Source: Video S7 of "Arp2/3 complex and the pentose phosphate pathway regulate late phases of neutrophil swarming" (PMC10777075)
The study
The authors adapt a swarming-on-a-chip assay for confocal microscopy. Primary mouse bone marrow neutrophils are placed on thin glass coverslips printed with circular patterns of heat-killed Staphylococcus aureus particles, and individual cells and structures inside them are filmed as the cells swarm.

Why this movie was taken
To image reactive oxygen species (ROS) live in swarming neutrophils. Cells express Lifeact-GFP, which labels filamentous actin (glow colours, dark red to bright orange with rising intensity). Cyan is BioTracker Orange OH and HClO dye, which reports hydroxyl radicals and hypochlorous acid. The bacterial particles are not labelled in the frames seen. Single panel, one confocal z-plane, 0.41 frames/min (about 2.4 min per frame); clock in min:s, reading 97:31 in the last frame. Scale bar 10 µm. The movie opens with a title card. The caption names no drug; the related figure includes both untreated and G6PD-inhibitor-treated cells, so it is unsure whether a treated part is included.

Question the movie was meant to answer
Does the ROS dye signal change over time, and if so when and where, within cells and across the field?

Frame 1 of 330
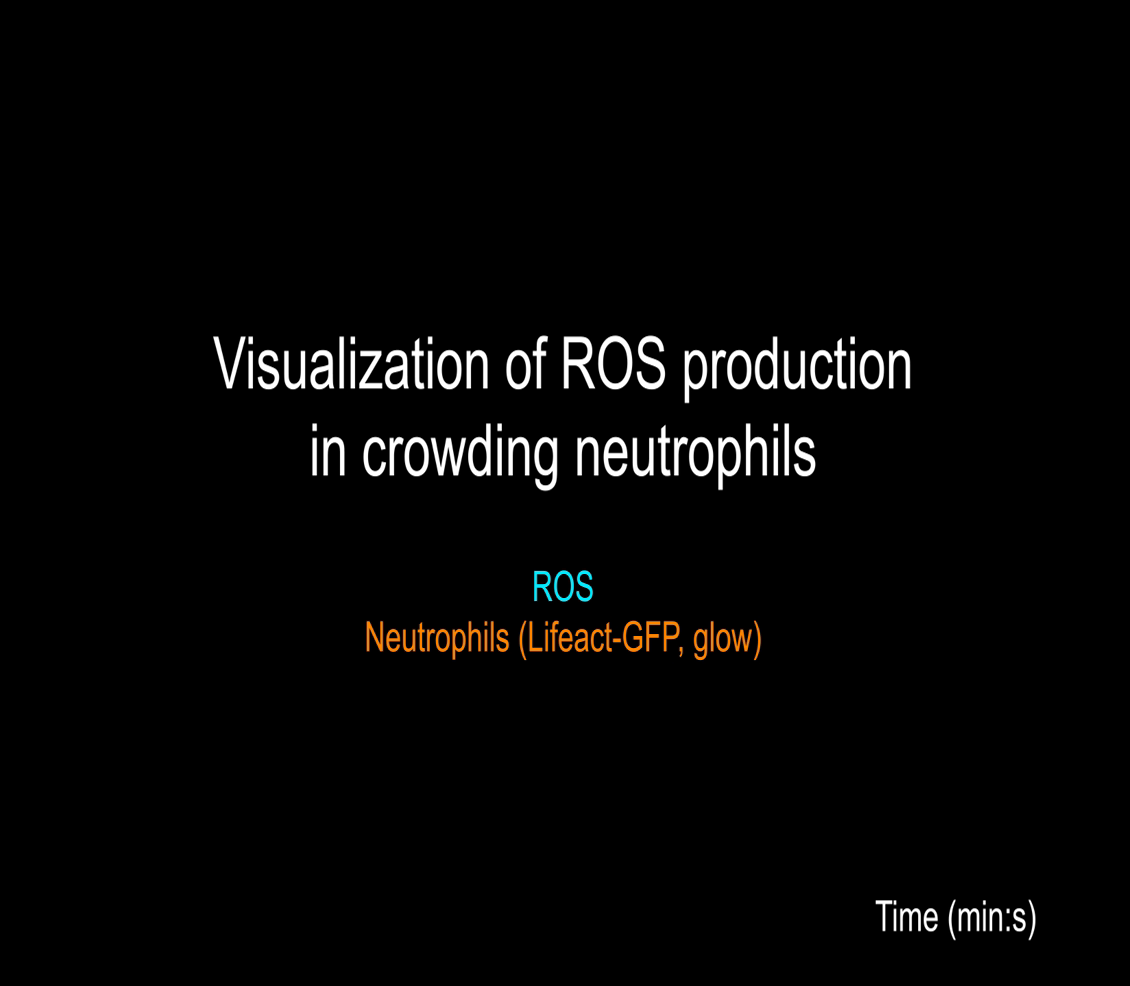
Mouse bone marrow neutrophils are about to meet printed clusters of heat-killed *S. aureus*, which stand in for a focus of infection. In other work, the first neutrophils to contact such a target release attractants, notably leukotriene B4, that recruit more cells until they pack into a swarm. Polymerising actin drives this crawling and also builds the cups that engulf particles, so Lifeact-GFP should report leading edges, cortex and phagocytic cups.

Engulfment normally triggers the oxidative burst. NADPH oxidase assembles on phagosomal or plasma membrane and passes electrons from NADPH to oxygen, making superoxide. This becomes hydrogen peroxide, which myeloperoxidase converts to hypochlorous acid, while iron chemistry can yield hydroxyl radicals. G6PD feeds the burst by regenerating NADPH through the pentose phosphate pathway. The dye reports these downstream oxidants rather than superoxide itself, and if its oxidation is irreversible, as is likely, its signal would record accumulated exposure more than the momentary rate.

The experiment asks whether the burst starts in phagosomes, how it spreads within each cell, and whether crowded neighbours fire together or one by one. The state of the cells is still unknown: this frame is a title card naming ROS and "crowding neutrophils", with no cells or baseline signal visible.

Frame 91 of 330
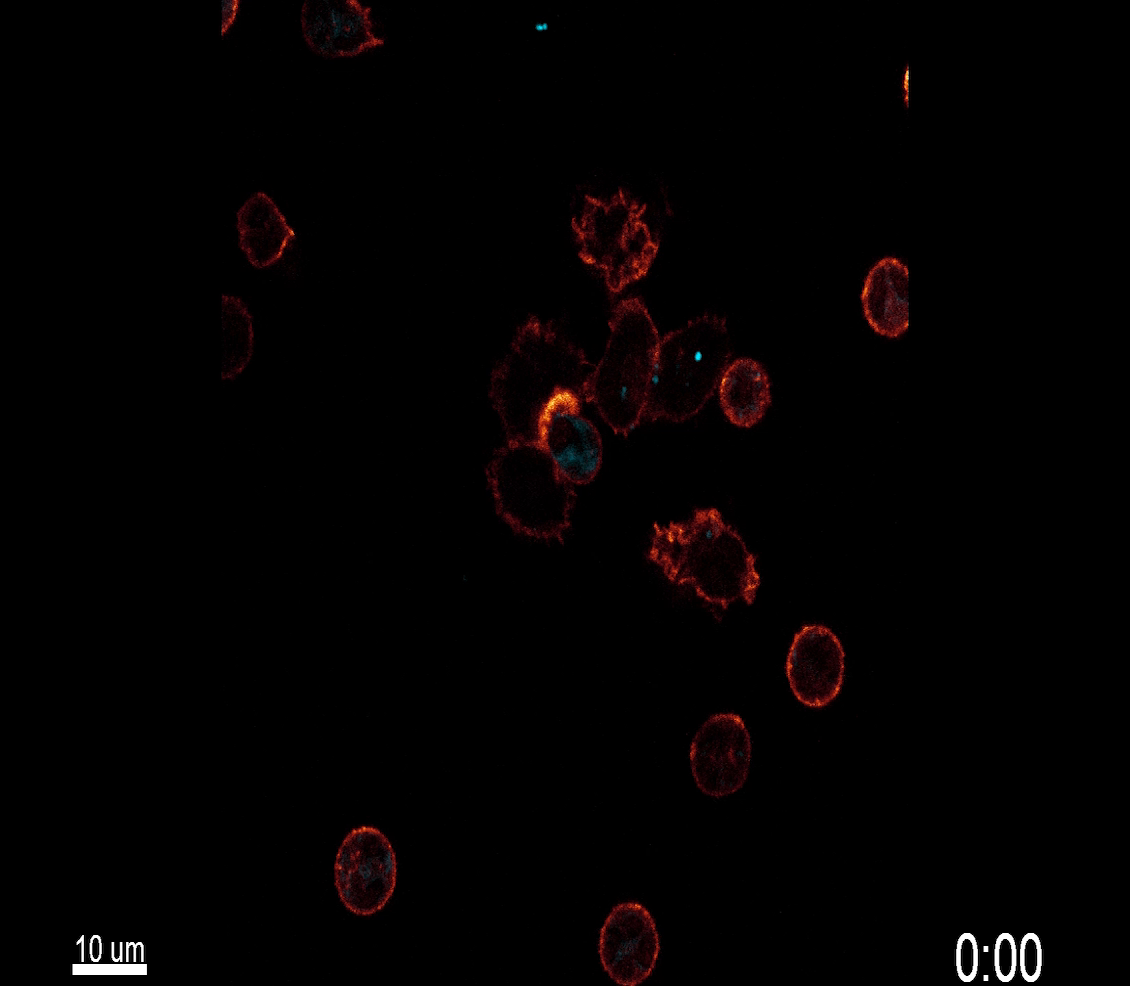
At the start of the recording, the neutrophils are already in different states of activation. Scattered cells are rounded with a thin, even actin cortex, as expected before adhesion or polarisation, while a loose central group is spread and touching, with spiky or ruffled Lifeact edges. These cells have probably met the target, though the unlabelled particles can't confirm it.

Oxidant signal is low and uneven. Several spread cells hold only one or a few small ROS-dye spots, which fits oxidants confined to phagosomes or granules, and some have almost none. One small round cell in the cluster instead has dye through much of its interior, sparing a dark region that may be nucleus or a vacuole. A dense actin crescent caps it where it meets a spread neighbour. That could be the neighbour's phagocytic cup around a dying cell, or the round cell's own polarised cortex.

A bright spot lying apart from any visible cell shows that dye puncta alone don't prove a phagosomal burst. So far, contact with neighbours has not produced a shared burst.

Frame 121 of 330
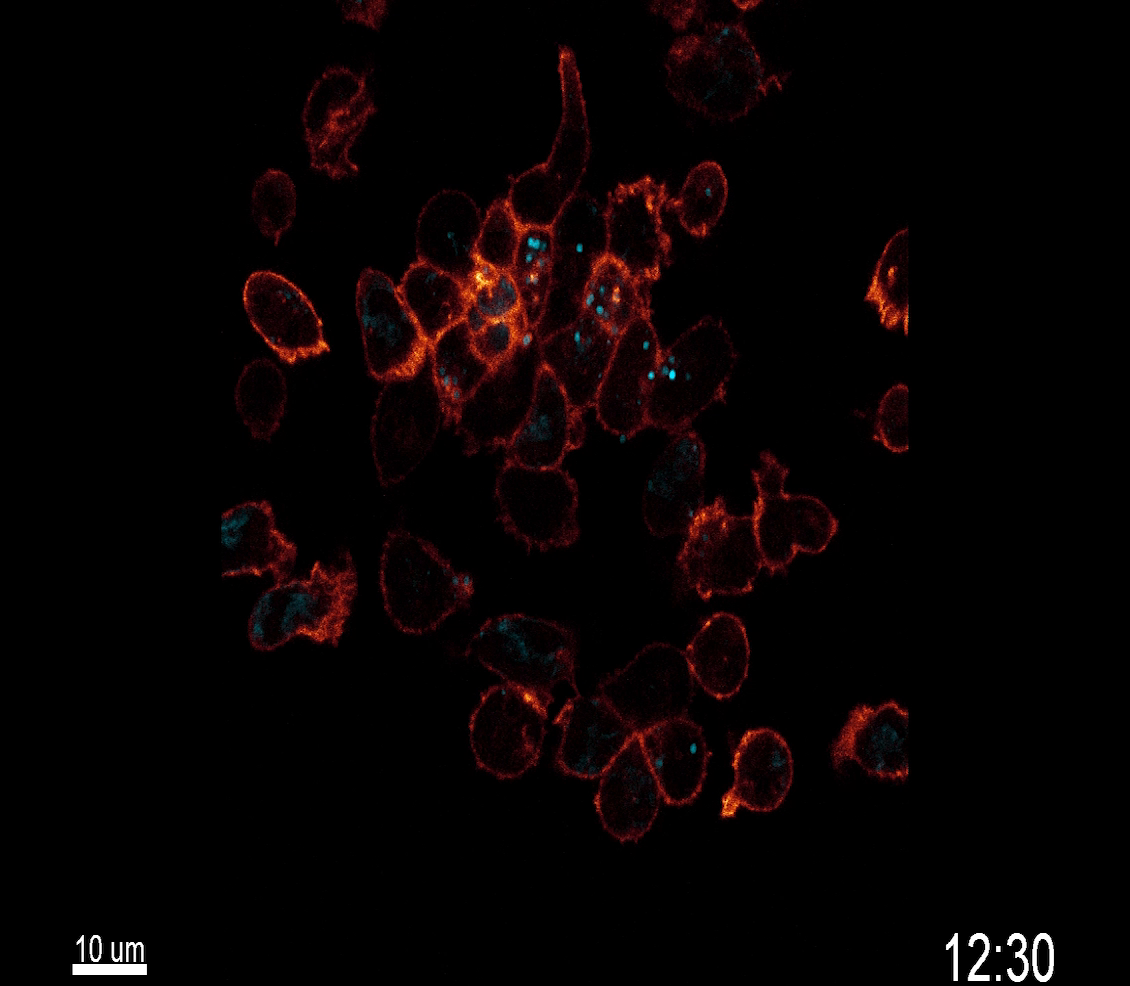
The neutrophils are now swarming. Within five minutes, rounded cells elongate and build ruffled, actin-rich fronts, many of those below facing the central group, which grows from a handful of cells to about twenty tightly apposed ones. This directed recruitment fits attractant release by the first responders, probably including leukotriene B4.

The oxidant signal lags behind packing. Cells are already crowded by 7:30 with few puncta, but by 12:30 several central cells hold multiple bright ROS-dye spots. One long-resident cell goes from one obvious spot to several, which suggests oxidants building up in separate phagosomes, though a small focal shift could contribute. Neighbours in the same cluster remain nearly dark, and the newer group below has few spots, so contact alone does not set off a uniform burst.

Faint diffuse dye also occurs in motile arrivals, behind their actin-rich fronts, so it weakens my earlier dying-cell reading. The actin crescent vanished by 2:30, and bright actin loops stood nearby at 5:00, consistent with transient ruffling or engulfment.

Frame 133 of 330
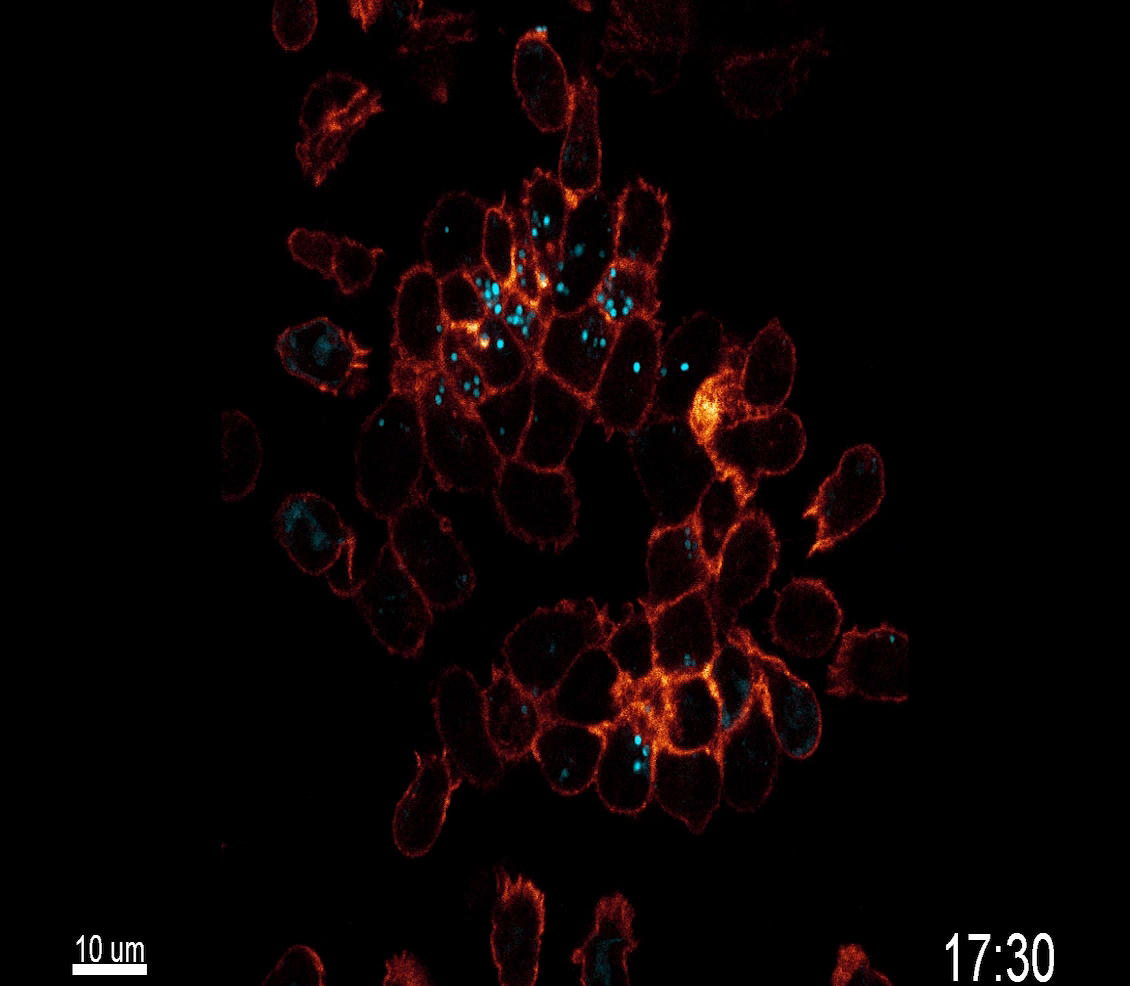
The swarm is now producing oxidants mainly in its longest-packed core, while recruitment builds a second cluster below. ROS-dye spots do not rise steadily: they thin out at 15:00, then by 17:30 fill several neighbouring core cells. Because spots leave the single focal plane, my earlier single-cell count was weak evidence, but the rise across many core cells is more convincing. The cytoplasm around these spots stays dark, as expected if oxidants are made and trapped in phagosomes.

Actin loops and thick actin-rich contacts occupied part of this core at 12:30 and 15:00, before the spots multiplied there, which fits engulfment followed by oxidase assembly. The lower cluster may be repeating this sequence: its actin loops at 15:00 become a dense meshwork, and one adjacent cell now holds several bright spots.

Newly arrived cells bridge the two clusters, yet most remain nearly dark. Packing is therefore spreading faster than the burst, which probably needs local particle uptake.

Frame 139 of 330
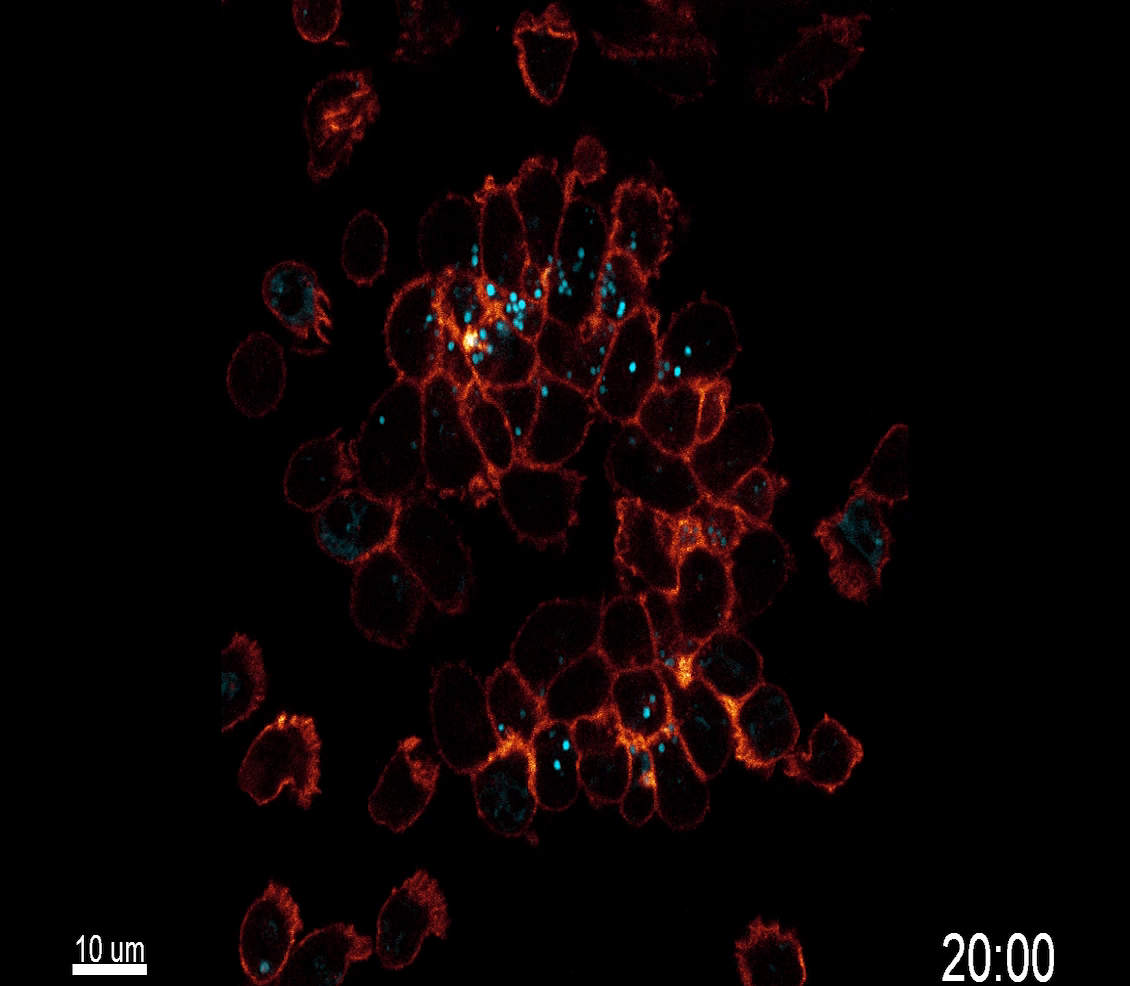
The second cluster is now producing oxidants too, though still fewer than the older core. At 17:30 a dense actin meshwork filled its centre. By 20:00 much of that has resolved into cell borders, and a cell near the same place holds several bright ROS-dye spots, with fainter ones beside the remaining actin-rich contacts. This supports uptake followed by oxidase assembly, but cells shift too far between frames to prove that the same cell did both.

In the bridge, faint dye spots now lie within a new actin-rich patch, perhaps young phagosomes. A bright actin mass higher in the bridge has dispersed, so these structures turn over within minutes.

The older core shows no clear further rise. Its spots gather around a persistent actin focus, and several surrounding cells carry theirs at core-facing ends, as if feeding on a shared target. A peripheral cell with diffuse dye appears to have joined the swarm without turning punctate, so diffuse signal may reflect dye loading or basal oxidants rather than phagosomal burst.

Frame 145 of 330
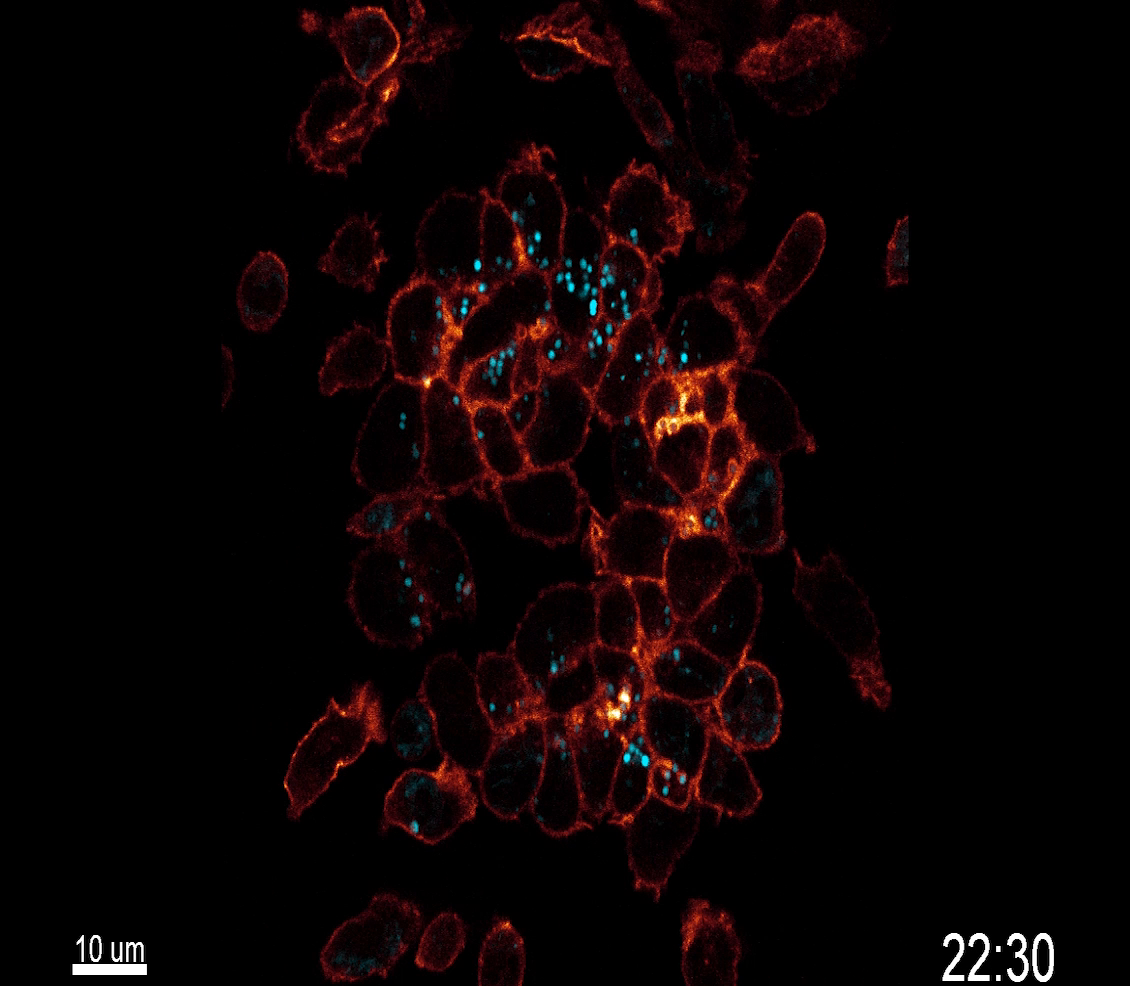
The swarm is now burning in more cells, while new uptake appears to be starting in the bridge. There, a dense actin band has formed between neighbours, and its edge is scalloped into loops about 1-2 µm across. That suits phagocytic cups around single bacteria or small clumps. The loops hold almost no ROS dye, as expected if engulfment precedes oxidase assembly and detectable oxidant. Further along the bridge, the faint spots I called possible young phagosomes now form a slightly brighter group beside a more compact actin focus.

In the older core, ROS-dye spots have multiplied across several cells, but the actin focus I called persistent has dispersed, so the oxidant-bearing compartments outlast it. The lower cluster has new intense actin clumps, with bright spots alongside.

Two nearly dark cells at the swarm's edge now hold several spots each without obvious actin loops. They probably took up particles between frames or outside this plane, though focal shift could contribute. Many packed neighbours remain dark.

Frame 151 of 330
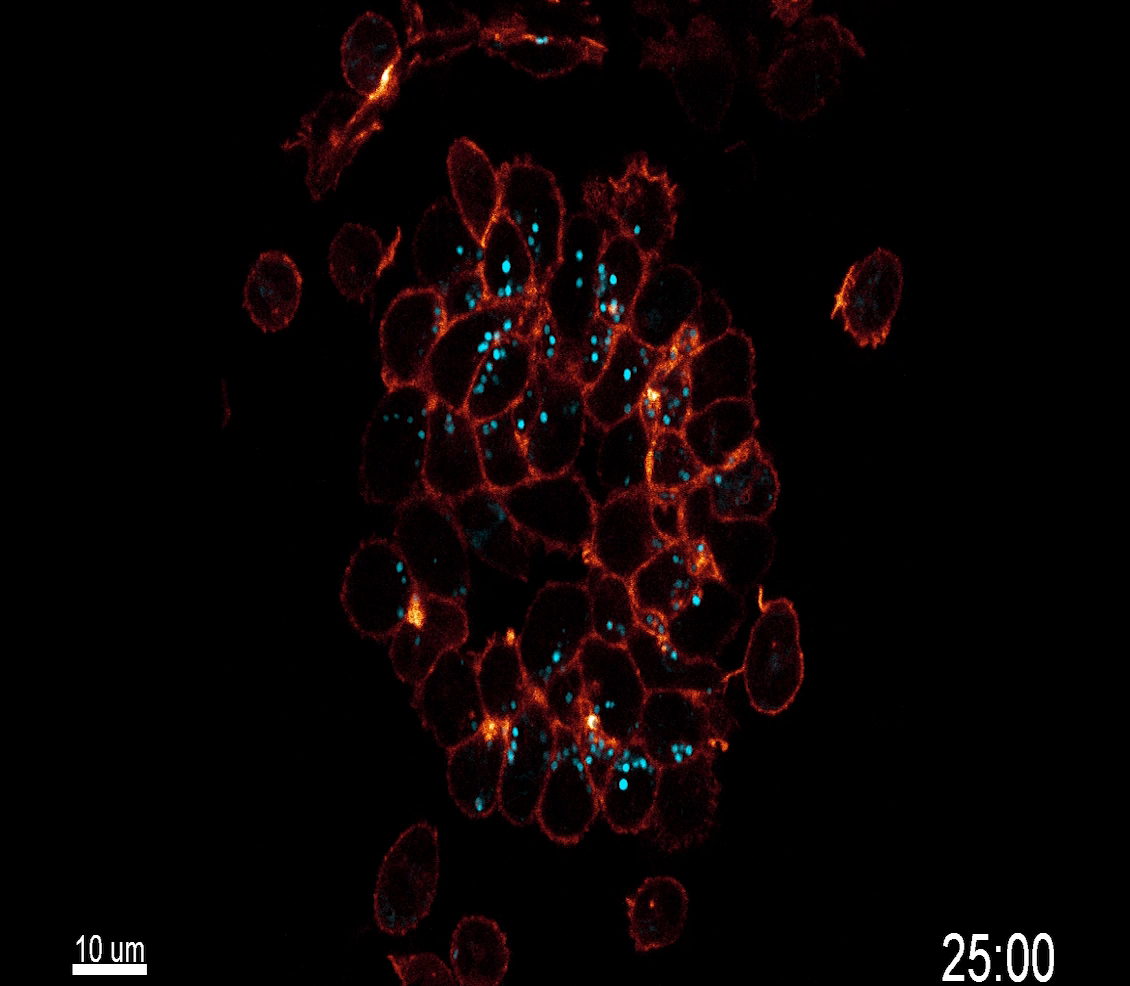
The bridge is now following its uptake with oxidants, the clearest support so far for engulfment preceding the burst. The scalloped actin band, nearly free of ROS dye at 22:30, has gone. Near the same place, a smaller actin focus borders a cell holding about half a dozen spots, mostly dimmer than those in the older core, as expected if these phagosomes are young. Cups would then disassemble and detectable oxidant build up within about 2.5 minutes, though cell movement keeps the match from being certain. Farther down the bridge, spots have also brightened beside remaining actin.

The lower cluster shows the strongest gain: several adjacent cells hold bright spots at their swarm-facing ends, near actin foci, probably because they are feeding on shared particles. The older core mainly redistributes its spots among cells, with no clear net rise.

Recruited cells now close the left flank, leaving a small central gap. Many cells there stay nearly dark, and most cells outside show only diffuse dye, so uptake still predicts the burst better than crowding.

